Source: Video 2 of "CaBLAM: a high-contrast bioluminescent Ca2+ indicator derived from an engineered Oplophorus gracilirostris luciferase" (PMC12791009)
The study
The authors engineer a luciferase from the shrimp Oplophorus into a genetically encoded calcium sensor that makes its own light from an added substrate, so no excitation light is needed. They test it in cultured cells, mice and zebrafish larvae.

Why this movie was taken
It is part of testing the sensor in cultured rat hippocampal neurons (from E18 embryos, imaged after 20 to 30 days in culture) given electrical field stimulation. Neurons express CaBLAM from the synapsin promoter; light emission reports calcium (brighter when calcium rises) but also needs the substrate, furimazine. In the protocol, perfusion runs 60 s without furimazine, then with it (4.6 or 9.2 µM; which one here is not stated). Stimuli are trains of 1 ms pulses at 83 Hz, from 1 to 160 pulses; their times are not marked in the frames seen. Single widefield panel, 20x objective, about 37 °C, shown in false colour without a key. Recorded at 10 Hz in the protocol; the printed clock runs 0 to 702 s. Scale bar 100 µm.

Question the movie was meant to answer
Does light from the neurons change over the recording and with electrical stimulation, and if so when, where and by how much?

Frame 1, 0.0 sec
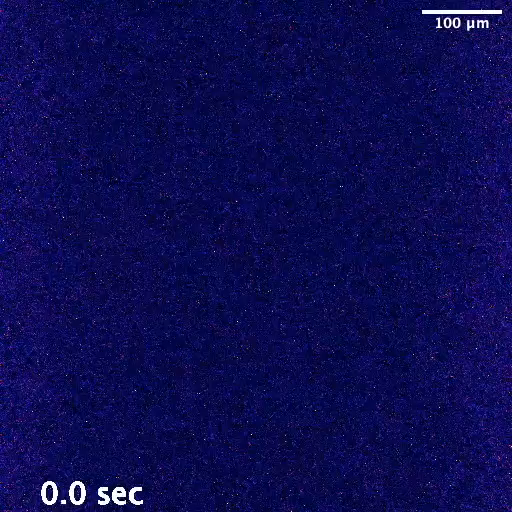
Neurons in this culture are emitting no detectable light: the frame shows only pixel-scale speckle, with no soma or neurite outlines, and the noisier side margins follow no cell shape, so are probably camera background. By the protocol, furimazine should not yet have arrived. Without substrate, CaBLAM stays dark at any calcium level, so this frame cannot tell us whether the neurons are silent or firing, or where they lie.

After 20 to 30 days in culture, hippocampal neurons typically form a dense, synaptically connected network that can fire spontaneously. The synapsin promoter restricts CaBLAM to neurons, so any glia among them should stay dark. At rest, pumps and exchangers keep cytosolic calcium near 100 nM. A field pulse can depolarise neurons to threshold; the resulting action potential opens voltage-gated calcium channels. At 83 Hz, pulses come 12 ms apart, faster than calcium is cleared, so calcium should build up through a train, which lasts about 2 s at 160 pulses. CaBLAM oxidises furimazine using oxygen, and calcium binding raises its light output.

The experiment therefore probes two separable steps: substrate entry, which should raise light slowly across expressing cells, and calcium entry, which should add brief rises on top of it.

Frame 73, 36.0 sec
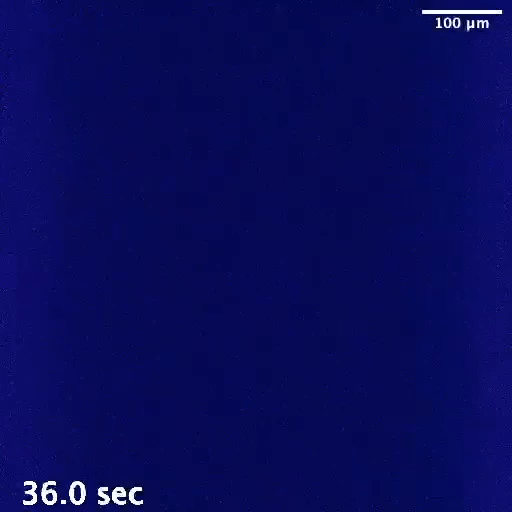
The neurons remain dark through the first 36 s, with no soma, neurite or brief flash emerging at any sampled moment, as expected if CaBLAM still has no furimazine to oxidise. The fine speckle disappears within the first 6 s, but this is probably video compression smoothing camera noise and not cells dimming, since no cell-shaped signal was there to lose. The slightly brighter side margins persist unchanged, which supports reading them as background.

This steady darkness is a useful baseline: neither the culture nor the medium adds visible light of its own, so cell-shaped light appearing later can be credited to the luciferase reaction. It says nothing about firing. A mature network could be bursting spontaneously now, with calcium binding the sensor, and still emit no light. By the protocol, substrate should enter the perfusion at about 60 s, if the printed clock starts with the perfusion.

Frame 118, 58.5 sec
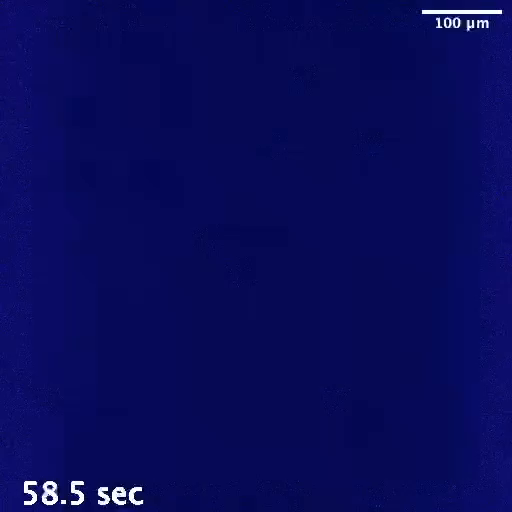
The neurons still emit no detectable light at 58.5 s, so CaBLAM is probably still without furimazine almost to the end of the planned substrate-free minute. No soma or neurite rises above background at any sampled moment. A few patches of fine texture, roughly the size of a soma, stand out in the latest frame, but they are no brighter than their surroundings and are absent from the frames before it. They are more likely compression than first emission, unless cells later light up at those same places.

The dark baseline now covers nearly the whole pre-substrate period. Light need not begin exactly at 60 s: furimazine must still travel through the perfusion line, mix into the chamber and cross the neuronal membranes to reach the sensor. Any delay would therefore reflect delivery and uptake, and the first glow would mark substrate arrival before it could be read as a calcium rise.

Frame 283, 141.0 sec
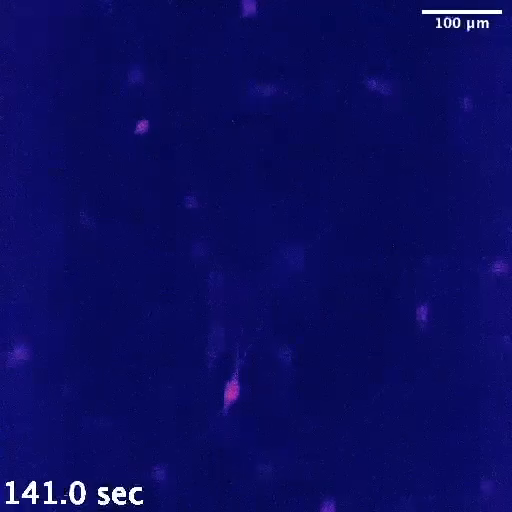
The neurons have begun to emit light because furimazine has very probably reached CaBLAM: scattered somata, all dark at 58.5 s, are visible by 106.5 s, consistent with the planned switch at about 60 s plus delivery and uptake. The brightest neuron, a spindle-shaped soma with a tapering process, keeps brightening gradually to 141 s, and several fainter cells also strengthen. A slow rise shared by separated cells fits substrate accumulating in the cytosol better than spiking, which should add rises lasting seconds. No such flash appears at the sampled moments, though brief ones could fall between them. A slow calcium increase cannot be excluded.

The cells differ widely in brightness, probably through sensor expression, resting calcium and focus, so the brightest neuron is not necessarily the most active. Most of the textured patches at 58.5 s do not coincide with these somata, supporting compression as their cause. Because the baseline is still climbing, any stimulus response must be judged against each cell's own rising glow.

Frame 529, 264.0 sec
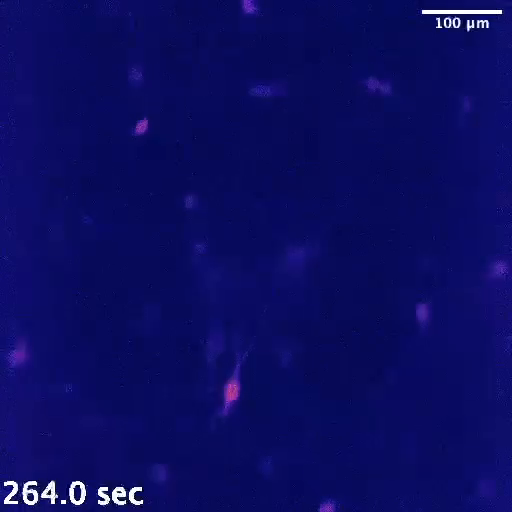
The neurons have settled into a nearly steady glow. The climb flattens at about 160 s, and the same somata seen at 141 s then stay lit to 264 s with no change larger than their flicker. The spindle-shaped neuron is still the brightest, with a process that comes in and out of view.

The plateau probably means that perfusion and uptake now replace furimazine about as fast as CaBLAM uses it, while cytosolic calcium stays near rest. The absence of a clear decline argues against substantial substrate depletion or luciferase inactivation so far. The glow may combine emission at resting calcium with some calcium-independent emission.

No shared brightening stands out from the flicker anywhere between 141 and 264 s, so neither large network bursts nor strong stimulus responses occur here. Single spikes, or a train of very few pulses, could still add too little light to be seen. A stable baseline should make a later calcium rise easier to recognise.

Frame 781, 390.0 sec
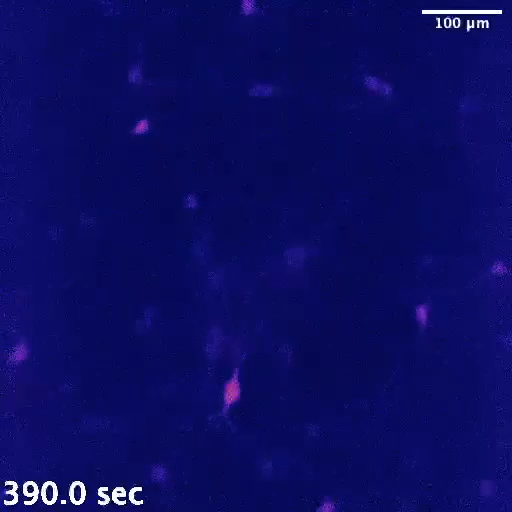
Many neurons show one weak, brief shared calcium rise at 351 s, in an otherwise steady glow that lasts to 390 s. The upper-right pair brightens by more than half, and the right-hand neighbour of the spindle-shaped neuron, the top-edge cell and several cells in the haze join to lesser degrees. The spindle-shaped neuron's forked upper processes, probably dendrites, light faintly at the same moment. All are falling by 354 s and near their former glow by 355.5 to 357 s. The bright upper-left and bottom-edge cells do not clearly take part.

A rise within 1.5 s shared by separated cells fits action potentials opening calcium channels, not furimazine delivery. A short field train is possible, but one small event cannot be told from a spontaneous network burst. Its appearance in only some cells probably reflects differences in sensor expression or spike number.

No other shared rise appears between 264 and 390 s. About five minutes of emission without a clear decline strengthens the case that perfusion keeps CaBLAM supplied with furimazine. It also suggests that the cells remain intact, because a leaking membrane would let calcium flood in.

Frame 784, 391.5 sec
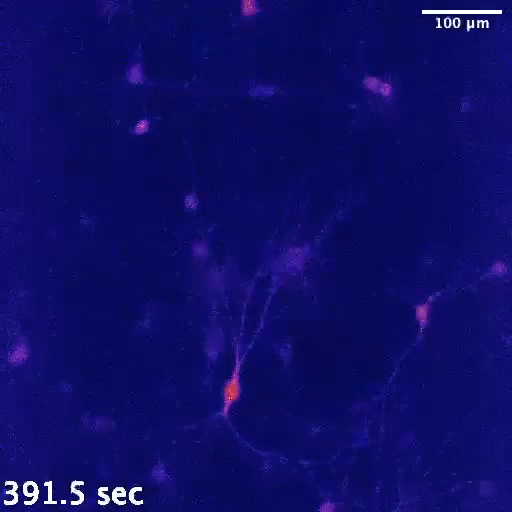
Many neurons have just raised their cytosolic calcium together, the first strong shared response; I number the later ones from here. Within 1.5 s the spindle-shaped neuron brightens and its forked processes light up, along with a long neurite from its opposite pole. The neuron to its right, several separated somata and the hazy patch beyond the fork also strengthen. Furimazine arrived over tens of seconds, so a jump this fast fits calcium binding to CaBLAM much better than substrate delivery.

Action potentials probably opened voltage-gated calcium channels in somata and neurites. Thin neurites have a high surface-to-volume ratio, so influx can raise their calcium steeply, which may be why they emerge from near darkness. Some cells, such as the one at the left edge, change little, perhaps through weaker firing or sensor saturation.

The weak rise at 351 s involved many of the same cells and the same fork, about 40 s earlier. Two events do not make a rhythm, so a field train is likely, but a spontaneous network burst could look the same.

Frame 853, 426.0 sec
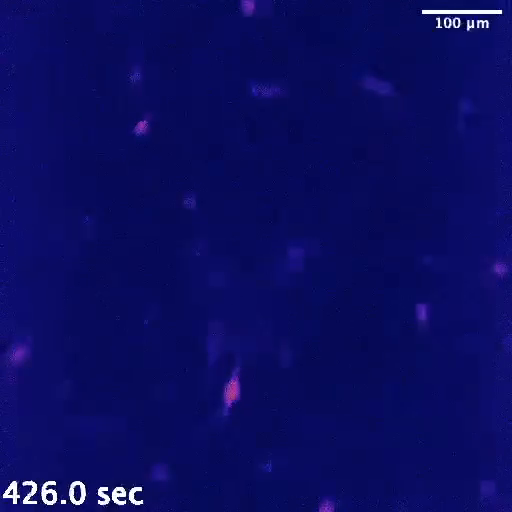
The neurons have cleared most of the shared calcium load within 6 s. By 397.5 s the spindle-shaped neuron has dropped close to its earlier glow, its fork and long opposite neurite have nearly vanished, and its right-hand neighbour and the upper-right pair have dimmed. Pumps and exchangers in the plasma membrane, with uptake into ER and mitochondria, probably remove the calcium, and CaBLAM then loses it. Neurites may clear fastest, but being dim they also drop below detection first.

One cell breaks step: a branched cell in the haze, above and left of the fork. It begins to brighten with the others at 391.5 s but keeps climbing while they fade, peaks at about 396 s and is back near rest by 405 s. Its calcium therefore builds for longer, probably because it goes on firing after the others stop, although slower clearance could add to this.

The remaining somata then hold a nearly steady glow to 426 s, so the response did not exhaust the furimazine or leave a lasting calcium overload. The fainter processes at 426 s probably reflect compression.

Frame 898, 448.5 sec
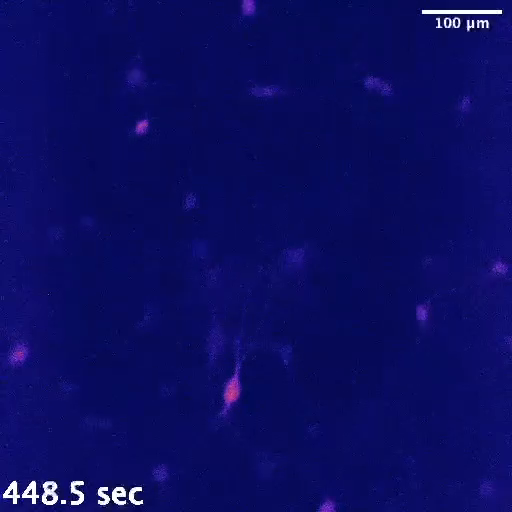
Many of the same neurons have fired calcium up together a second time and recovered. At 432 s the spindle-shaped neuron, its right-hand neighbour, the upper-right pair and the top-edge cell all brighten, and the spindle-shaped neuron's processes light far into the haze. Most of these cells rise further than they did at 391.5 s. The tapering, branching tree is probably dendrites invaded by back-propagating spikes; the thin, curved neurite opposite may be its axon.

By 436.5 s most cells are dimming, and by 441 to 442.5 s they are near their former glow, so calcium clearance still works and furimazine is not exhausted. The branched cell in the haze left of the fork again starts with the others but peaks about 4.5 s later, at 436.5 s, while its neighbours fade. The repeat suggests prolonged firing or slow clearance as a property of that cell, not one chance spike. The left-edge cell again barely responds.

The strong responses at 391.5 and 432 s lie about 40 s apart, and the weak one at 351 s precedes them by the same interval. Regular field trains are therefore likelier, though rhythmic network bursts remain possible.

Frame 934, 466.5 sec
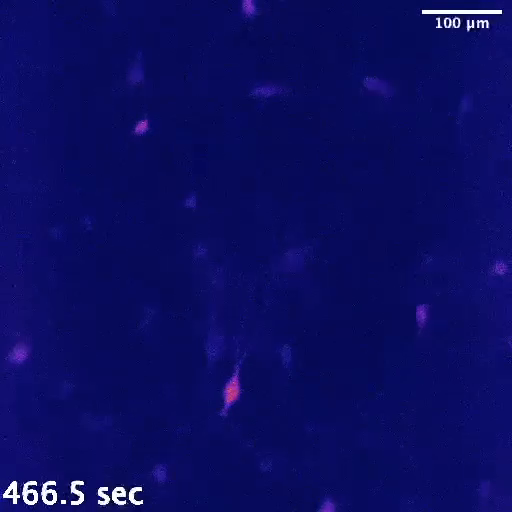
The neurons are back at their resting glow and stay there through 466.5 s, with no new shared calcium rise. The spindle-shaped neuron, its right-hand neighbour and the upper-right pair keep nearly the same brightness throughout. The slight dimming of the left-edge cell is within the flicker between samples, as is the coming and going of the thin processes. The branched cell left of the fork also stays faint, so its lagging calcium signal has cleared too.

The earlier shared rises took several seconds to fade, so another of similar size would have been caught at this sampling. Single spikes could still pass unseen if they add too little light. The culture therefore shows no sign of large spontaneous bursts between the responses, which mildly favours imposed trains, although rhythmic bursts also leave quiet gaps. If the roughly 40 s spacing holds, the next shared rise should come near 472 s.

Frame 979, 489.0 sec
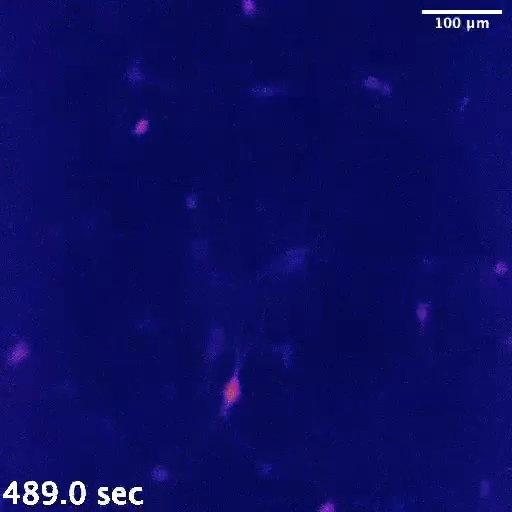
The neurons raise calcium together a third time, at the predicted moment. At rest at 471 s, they are near their peak by 472.5 s, and most are near their former glow by about 480 s. The shared rises at 391.5, 432 and 472.5 s, with the weak one at 351 s, keep a spacing of about 40 s, so regular field trains become the likelier driver, though stimulus times remain unmarked.

Calcium now shows in a wide web of neurites: the spindle-shaped neuron's branching dendrites, its probable axon curving well over 100 µm away, and fibres of uncertain origin beyond it. The right-hand neighbour and top-edge cell also brighten sharply, each further than in the two responses before, and the left-edge cell modestly, so that cell is not wholly unresponsive. A longer train probably explains this growth and breadth.

The branched cell left of the fork already rises at onset, goes on climbing to about 477 s and fades by 484.5 s. This favours slow calcium clearance or prolonged firing over purely late recruitment.

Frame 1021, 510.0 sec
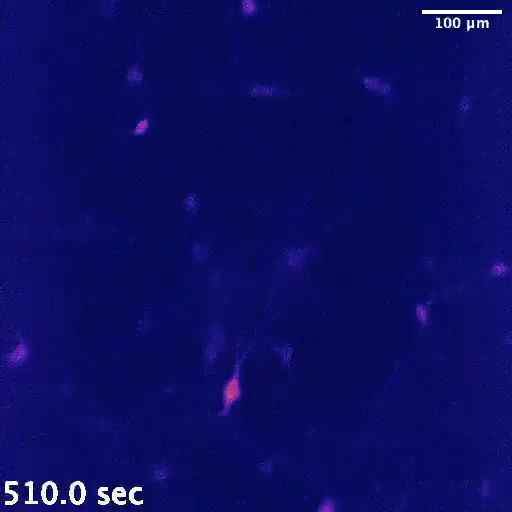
The neurons remain at their resting glow from 489 to 510 s, with no new shared calcium rise. The spindle-shaped neuron, its right-hand neighbour, the upper-right pair and the left-edge cell vary only within the flicker between samples. The branched cell left of the fork also stays faint, so its slow calcium signal has not returned.

The spindle-shaped neuron's fork is slightly easier to trace at 507 and 510 s, but its soma does not brighten clearly and other cells do not join in. This is more likely changing image sharpness than calcium entering dendrites, although a small local rise cannot be excluded.

The broad third response has therefore left neither a visible calcium overload nor an obvious loss of light, so substrate supply probably still matches use. A third quiet gap again favours imposed trains. At the same spacing, the next shared rise should come near 512 to 513 s.

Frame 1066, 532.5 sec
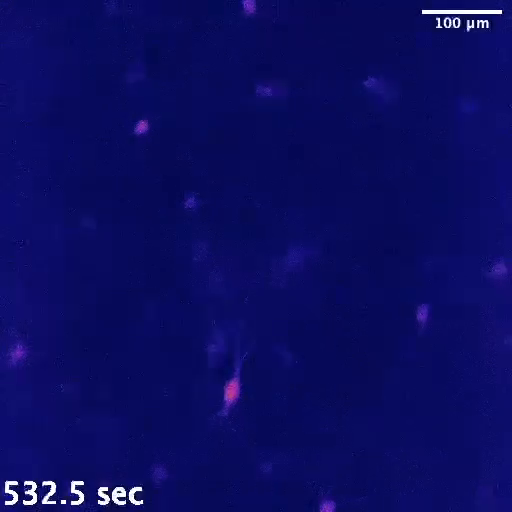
The neurons raise calcium together a fourth time, on schedule, with the broadest and brightest response so far. Dark-background neurites at 510 s are strongly lit by 513 s, about 40 s after the third rise, making imposed trains still likelier. The spindle-shaped neuron lights its long upper dendrites, shorter processes at its lower pole and its probable axon, while its right-hand neighbour lights a long process. The bright upper-left cell and several small somata, nearly unmoved before, now respond strongly. The left-edge cell brightens clearly too, so its earlier weak responses probably did not reflect sensor saturation.

Calcium falls quickly by 517.5 s and then more slowly: dendrites and the probable axon remain traceable at 520.5 s and almost vanish by 529.5 s. This longer tail suggests a larger load, probably from a longer train, with clearance and CaBLAM's calcium release both shaping the decay. The branched cell left of the fork again fades late, holding its peak to 517.5 s and still faintly raised at 525 s.

By 532.5 s several somata look slightly dimmer than at 510 s. Local furimazine consumption is possible, but flicker or compression could explain so small a difference.

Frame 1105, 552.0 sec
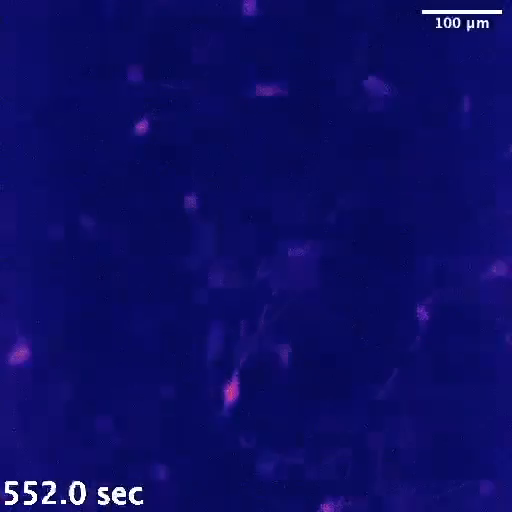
The neurons rest until 550.5 s, then begin a fifth shared calcium rise by 552 s. The spindle-shaped neuron's upper dendrites emerge, its right-hand neighbour lights a thin process, and the left-edge cell, the cell just right of the fork and some upper somata brighten together.

The rise was probably caught near its start, because neurites are showing while the spindle-shaped soma and that of its right-hand neighbour have not yet brightened. Calcium entering thin processes has little volume to fill, so it could climb there first, whereas the soma fills more slowly. In other cultured hippocampal pyramidal neurons, depolarisation raises calcium sooner in dendrites than in the soma (PMC9795003). Blocky compression could also produce this difference here, so the order is tentative. The branched cell left of the fork has begun to brighten, but only faintly, so it again starts with the others.

The onset comes about 40 s after the fourth, and such regularity further favours timed field trains. The resting glow showed no progressive decline before this rise, so the slight dimming at 532.5 s probably was not furimazine depletion.

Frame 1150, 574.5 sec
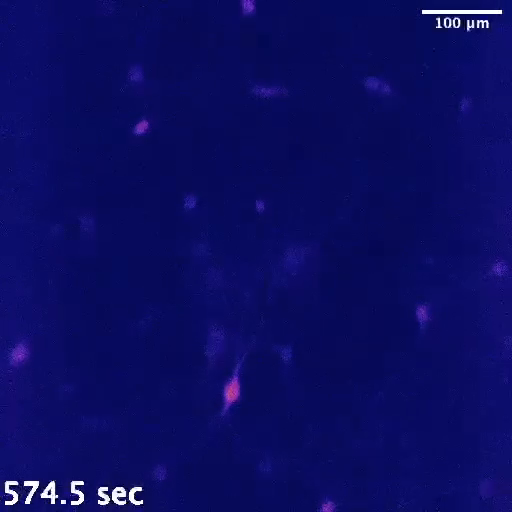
The neurons complete a fifth shared calcium rise, the longest-lasting so far, then clear it over about 15 to 20 s. Most cells peak about as brightly as in the fourth response but stay up longer; the left-edge, far-right and bottom-edge neurons rise clearly further. From 553.5 to 558 s the spindle-shaped neuron is intensely lit, with dendrites traceable roughly 300 µm toward the upper cells, basal dendrites splaying from its lower pole, and its probable axon curving away. Its soma is close to the top of the display range, so its true peak could be higher.

A longer train admitting more calcium probably explains the longer response. Dendrites and axon remain clear at 561 s and have almost gone by 567 to 571.5 s. This slow decay probably reflects a larger load on pumps, mitochondria and ER.

One small central soma above the fork behaves differently: scarcely visible in earlier responses, it brightens only after the others, peaks at about 560 to 562 s and is still raised at 574.5 s. It was probably recruited late or fired on after the train. Near-resting glow in the other cells at 574.5 s argues against lasting calcium overload or furimazine exhaustion.

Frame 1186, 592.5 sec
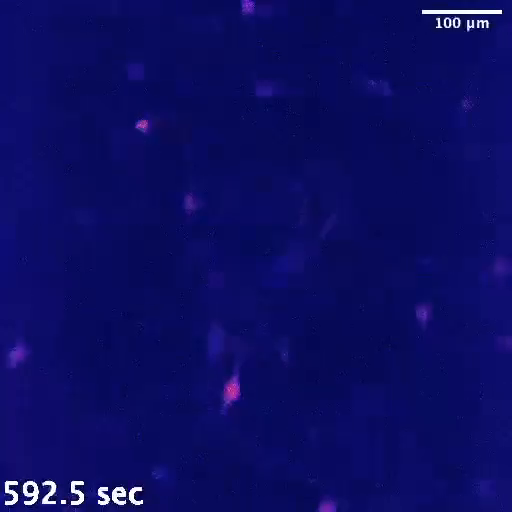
The neurons rest until 591 s, and by 592.5 s a sixth shared calcium rise may be starting. A small soma below the bright upper-left cell brightens in that last step, and a short, oblique stretch of neurite appears well above the fork. The timing, about 40 s after the fifth onset, fits another field train. However, the spindle-shaped neuron, its right-hand neighbour and the bright upper-left cell have not changed beyond their flicker, and blocky compression distorts fine detail here, so the start and the order of recruitment remain tentative.

During the quiet period most somata hold a steady glow, so the large fifth response has left no obvious overload or substrate shortage. One small central soma is the exception: it fades unevenly from 574.5 s and is essentially lost by 589.5 s. Having risen late, it probably also cleared its calcium more slowly than the others, although local substrate loss or compression of a weak signal could contribute.

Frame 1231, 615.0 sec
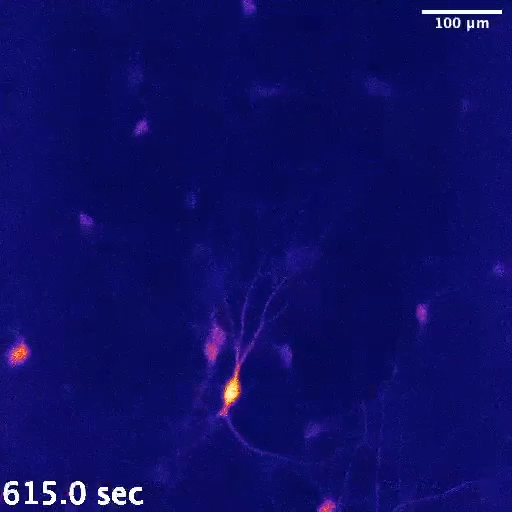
The neurons complete a sixth shared calcium rise, in most cells stronger than the fifth, and clear it at very different rates. The faint start at 592.5 s is confirmed: by 595.5 s nearly every known soma is intensely lit, cells that were dark at rest appear, and dendrites, the probable axon and distant fibres emerge together. The spindle-shaped soma stays at or near the top of the display range until about 605 s, so its true peak and early decay are hidden.

The upper somata and right-hand neighbour fall steeply by 600 s and approach rest by 604.5 to 607.5 s. The branched cell in the haze, the laggard of earlier responses, is back at rest by about 607 s as well. In contrast, the spindle-shaped, left-edge and bottom-edge neurons remain well above rest at 615 s, as do the spindle-shaped neuron's dendrites and probable axon. So does another soma, close beside the base of the fork on its left, which had recovered promptly before.

A longer train probably loaded these cells beyond rapid clearance; slow mitochondrial release, continued firing or sensor saturation could prolong the tail. Their gradual dimming argues against irreversible overload so far.

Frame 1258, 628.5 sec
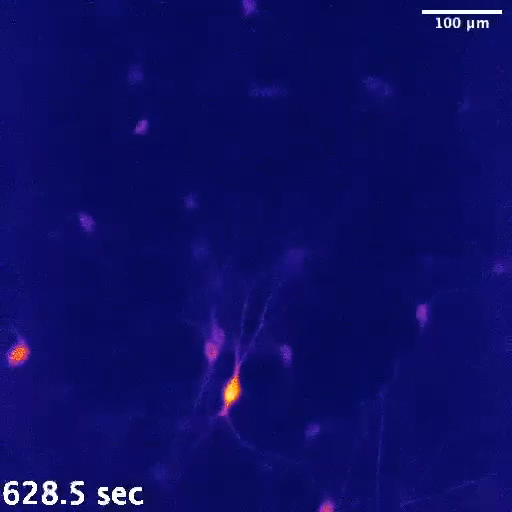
The most heavily loaded neurons are still clearing calcium from the sixth response, but slowly. The spindle-shaped soma dims only slightly from 615 to 628.5 s. Its dendrites and probable axon fade further yet remain traceable about 36 s after onset, whereas after the fifth response they had nearly gone within 20 s. The left-edge cell and the soma beside the fork's base barely change. The cell just right of the fork even brightens again, from a low at about 607 s to well above its resting glow by 627 s, which suggests renewed firing or calcium returning from its stores.

The upper somata are steady, and several sit a little below their glow before the train. Calcium may have undershot, or some furimazine or active CaBLAM may have been used up.

This split argues against slow calcium release from CaBLAM as the main cause of the long tails, because the same sensor has already recovered in neighbouring cells. More likely, the slow cells took up more calcium, and mitochondria are returning it to the cytosol as pumps remove it, although continued firing or stress could also contribute.

No new shared rise appears. If the 40 s spacing holds, the next train should arrive near 633 s, before these cells have fully recovered.

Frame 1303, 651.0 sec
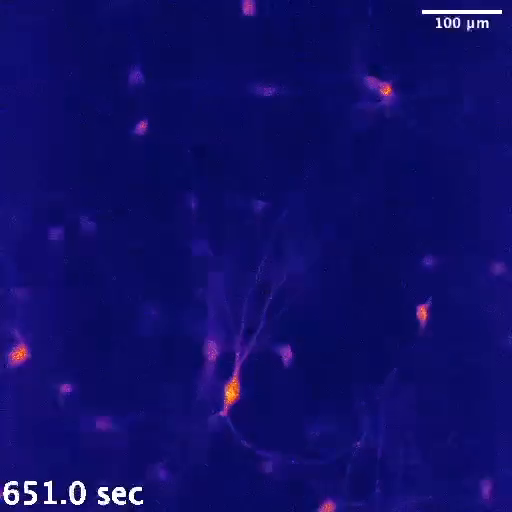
The neurons complete a seventh shared calcium rise on the 40 s schedule, and this time many cells recover more slowly. At rest or still in the sixth tail at 633 s, most are intensely lit by 636 s, with dendrites, the probable axon and the right-hand neighbour's long processes traceable across the culture.

After the sixth response the upper somata fell steeply within about 5 to 8 s; now they stay bright through 643.5 s and are only nearing rest at 651 s. One of the upper-right pair and the right-hand neighbour remain raised, suggesting a longer train has given these cells a heavier load too. The branched cell in the haze responds strongly and is nearly at rest by 648 s. The small late-rising central soma also relights, and stays lit.

The earlier slow cells differ. The left-edge cell climbs close to its previous peak, then falls below its level before the train. The spindle-shaped soma, already near the top of the display, gains little, steps down at about 643 to 645 s and is clearly dimmer than before the train by 651 s. The soma beside the fork's base does not brighten at all and ends slightly dimmer. Faster clearance is possible, but so are inactivated spikes after prolonged depolarisation, local furimazine depletion or CaBLAM inactivation. Light alone cannot separate less calcium from less luciferase output, so my calcium-only reading of their tail is less secure.

